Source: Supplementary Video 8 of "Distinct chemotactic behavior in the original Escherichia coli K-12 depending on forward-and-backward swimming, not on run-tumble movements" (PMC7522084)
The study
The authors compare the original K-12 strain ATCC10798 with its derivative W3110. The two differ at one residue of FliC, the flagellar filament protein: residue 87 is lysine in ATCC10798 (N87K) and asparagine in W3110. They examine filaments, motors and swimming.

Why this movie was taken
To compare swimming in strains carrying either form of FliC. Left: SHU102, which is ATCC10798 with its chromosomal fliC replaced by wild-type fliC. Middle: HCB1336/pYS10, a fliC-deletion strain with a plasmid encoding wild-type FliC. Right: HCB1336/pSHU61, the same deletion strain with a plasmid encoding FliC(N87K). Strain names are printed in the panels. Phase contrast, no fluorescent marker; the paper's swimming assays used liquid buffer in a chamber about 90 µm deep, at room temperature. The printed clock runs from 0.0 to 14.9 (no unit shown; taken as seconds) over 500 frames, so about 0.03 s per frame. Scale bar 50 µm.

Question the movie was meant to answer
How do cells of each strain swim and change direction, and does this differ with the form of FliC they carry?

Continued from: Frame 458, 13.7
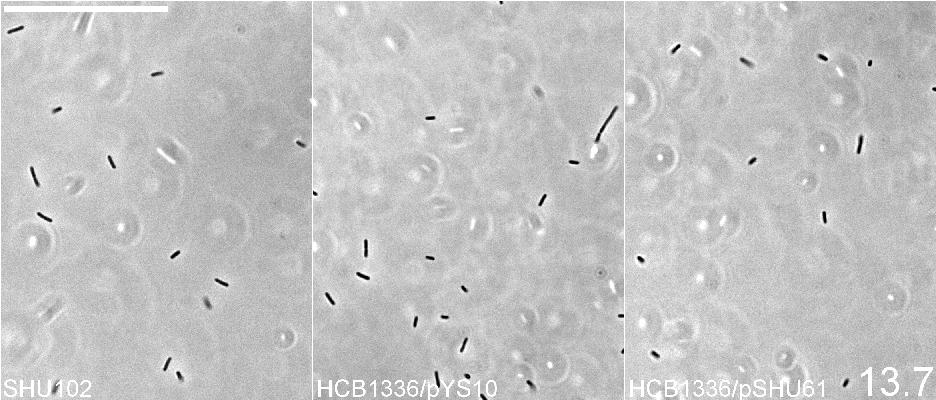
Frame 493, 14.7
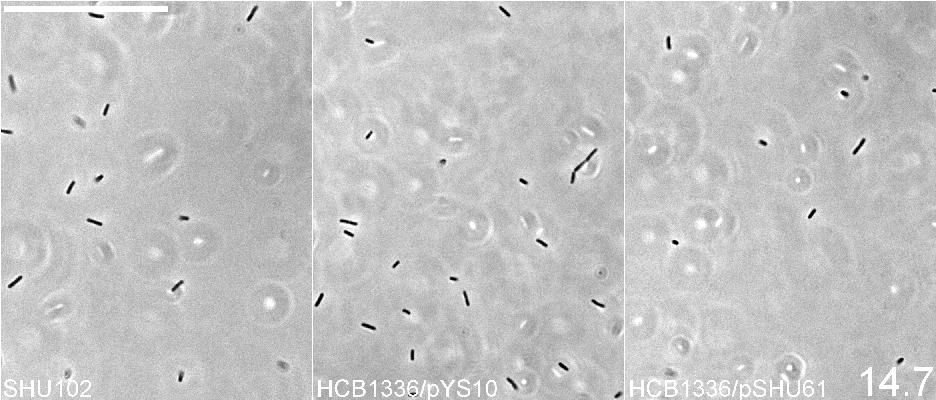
Wild-type FliC bundles still give well-aligned thrust, and wall drag probably bends most of the runs. Two SHU102 cells turn counterclockwise through about 130–140° at 15–16 µm/s, their bodies following their paths. A third runs almost straight at about 15 µm/s while its axis rocks by some 20°, the milder wobble seen before. The filamentous HCB1336/pYS10 cell keeps going at about 14 µm/s while its bend swings from one side to the other about five times per second, passing through straight each time. So regular a swing fits a rigid bend carried round as the whole body rolls, and makes the body's counter-rotation against its bundle visible.

One N87K cell gives a clear case of off-axis thrust: its body flips repeatedly by about 90°, yet it holds a nearly straight course at about 11 µm/s. Repeated tumbles should scatter that heading. Another runs about 13 µm at 12 µm/s with its body tilted less, roughly 30° from its path, so the misalignment varies between cells. Others turn end-on while advancing only 4–6 µm; one of these is the end-on cell, now shifting sideways, so it is not firmly attached. One rotates clockwise by about 130° within 3 µm, mostly in the last 0.4 s. N87K thus spares motor rotation but seems to weaken axial thrust; without visible filaments, their shape and bundling remain inferred.

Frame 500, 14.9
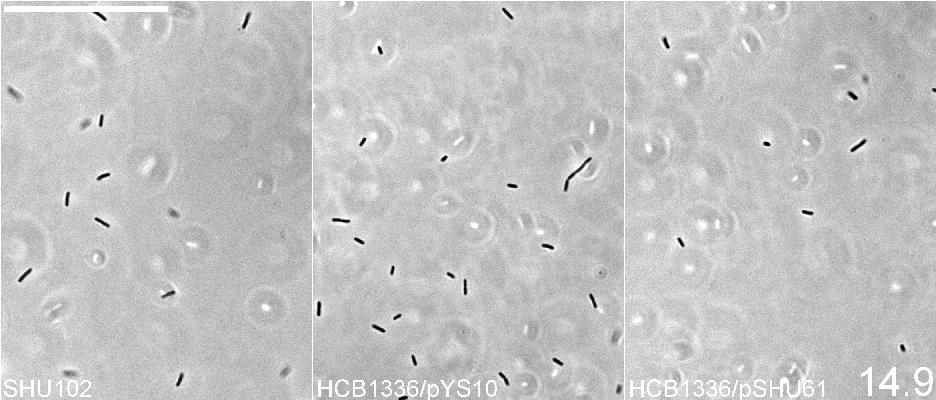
Wild-type FliC bundles keep pushing at 12–18 µm/s through this last 0.2 s, mostly along the body axis, while their torque counter-rotates the cell bodies. One SHU102 cell advances at about 18 µm/s as its axis rocks by some 25° and back, as a slightly off-axis body would when it rolls. Wobble can be large with wild-type FliC too: a short HCB1336/pYS10 cell swings through well over 90° yet advances steadily at about 17 µm/s. The filamentous cell's bend passes through straight, appears on the opposite side, then returns to the first side within about 0.2 s. This completes one more roll in the rhythm it has kept since entering, so a rigid bent body is the simplest reading, although a flexible joint driven at the same rhythm is not excluded.

One N87K cell advances at about 13 µm/s while its body swings across a broad angle. Another rotates clockwise by roughly 60° within 2 µm, and a third stays nearly end-on before tilting down. The mutant difference therefore looks like more frequent, stronger misalignment of thrust, not behaviour unique to N87K.

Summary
Each E. coli cell swims when rotary motors turn its FliC filaments as a bundle. Switching one or more motors, or loosening the bundle, would interrupt thrust. Filaments and motors are not visible here, so both are inferred from cell motion. Throughout, wild-type FliC drove many SHU102 and HCB1336/pYS10 cells at about 12–20 µm/s; in moving cells the body lay typically within about 10° of its path. Runs often curved counterclockwise (from 3.5 onward), probably through drag near a wall. Likely tumbles followed by new runs appeared at 4.3, 7.3 and 8.1, and near-complete reversals at 4.3–5.7 and 12.6–13.7 (both SHU102). Bundles mostly survived close passes at 10.8–11.6.

Followed N87K cells typically moved about 4 µm in a second, against 10–12 µm with wild-type FliC. Some nevertheless reached 15–20 µm/s (4.3, 5.7, 10.8), but moving cells typically lay about 50° off their path. Fast ones came end-on regularly, about every 0.25 s (4.3, 8.1), so their bodies probably rolled crosswise to the thrust rather than tumbling repeatedly. Slow ones turned more slowly; one kept about 3 µm/s for the whole movie and ended about 43 µm away. One N87K cell reversed twice within 0.4 s (11.3–11.8). An end-on cell that looked attached at 11.6–12.6 later shifted, so attachment explains little of the difference. Wild-type FliC cells sometimes wobbled too (11.6, 14.9).

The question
The movie answers this partly. Both wild-type FliC strains swim mainly in axial runs and change direction by smooth arcs, abrupt stops and swings, or occasional reversals. N87K cells swim with the body rolling across the path, usually slowly, and seldom show clear run-and-tumble cycles, though some swim nearly as fast. The 1.2, 4.3, 8.1 and 14.7 intervals show this best; single frames cannot. The shared deletion host points to FliC, and SHU102 shows that wild-type FliC supports swimming in the ATCC10798 background. Unmodified ATCC10798 is absent here, but in the paper's Supplementary Video 1 it swims with the same crosswise body, whereas W3110 aligns with its path. The cells followed are those near focus, some may be attached, and expression could differ between plasmids. This movie alone cannot separate altered filament shape, length or bundling from motor switching. Supplementary Video 11 favours shape: the N87K filaments there have a helical repeat a little over half that of HCB1336/pYS10, though only a few filaments are shown.

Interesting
First, swimming N87K cells curve counterclockwise like wild type (5.7, 9.8, 10.8). That sense follows motor direction in other bacteria (PMC7834020), so N87K motors probably turn normally; it does not reveal filament handedness. I am fairly sure of the shared sense, less of its cause. Fluorescently labelled filaments, imaged at high speed at known heights above glass, would show their helical form and how they sit on the rolling body.

Second, genetically alike cells differ widely: some N87K cells swim fast while others barely advance, and one HCB1336/pYS10 cell swings almost in place for more than three seconds (8.1–11.6). Filament number, length or plasmid expression may vary. The variation is clear, its cause a guess. Single-cell filament counts with long tracking, repeated with chromosomal alleles and in a cheY deletion that prevents tumbling, would separate these causes.

Third, a filamentous HCB1336/pYS10 cell swims at 13–14 µm/s while its bend swings from side to side about five times per second (13.7–14.9). This fits a rigid bent body rolling against its bundle, at a rate close to the roughly four rolls per second of fast N87K cells. The mutant body may therefore roll normally but sit across the thrust. I am fairly confident of the rolling, less of the comparison, because the cells differ greatly in length; three-dimensional imaging of bodies and filaments together would test it.

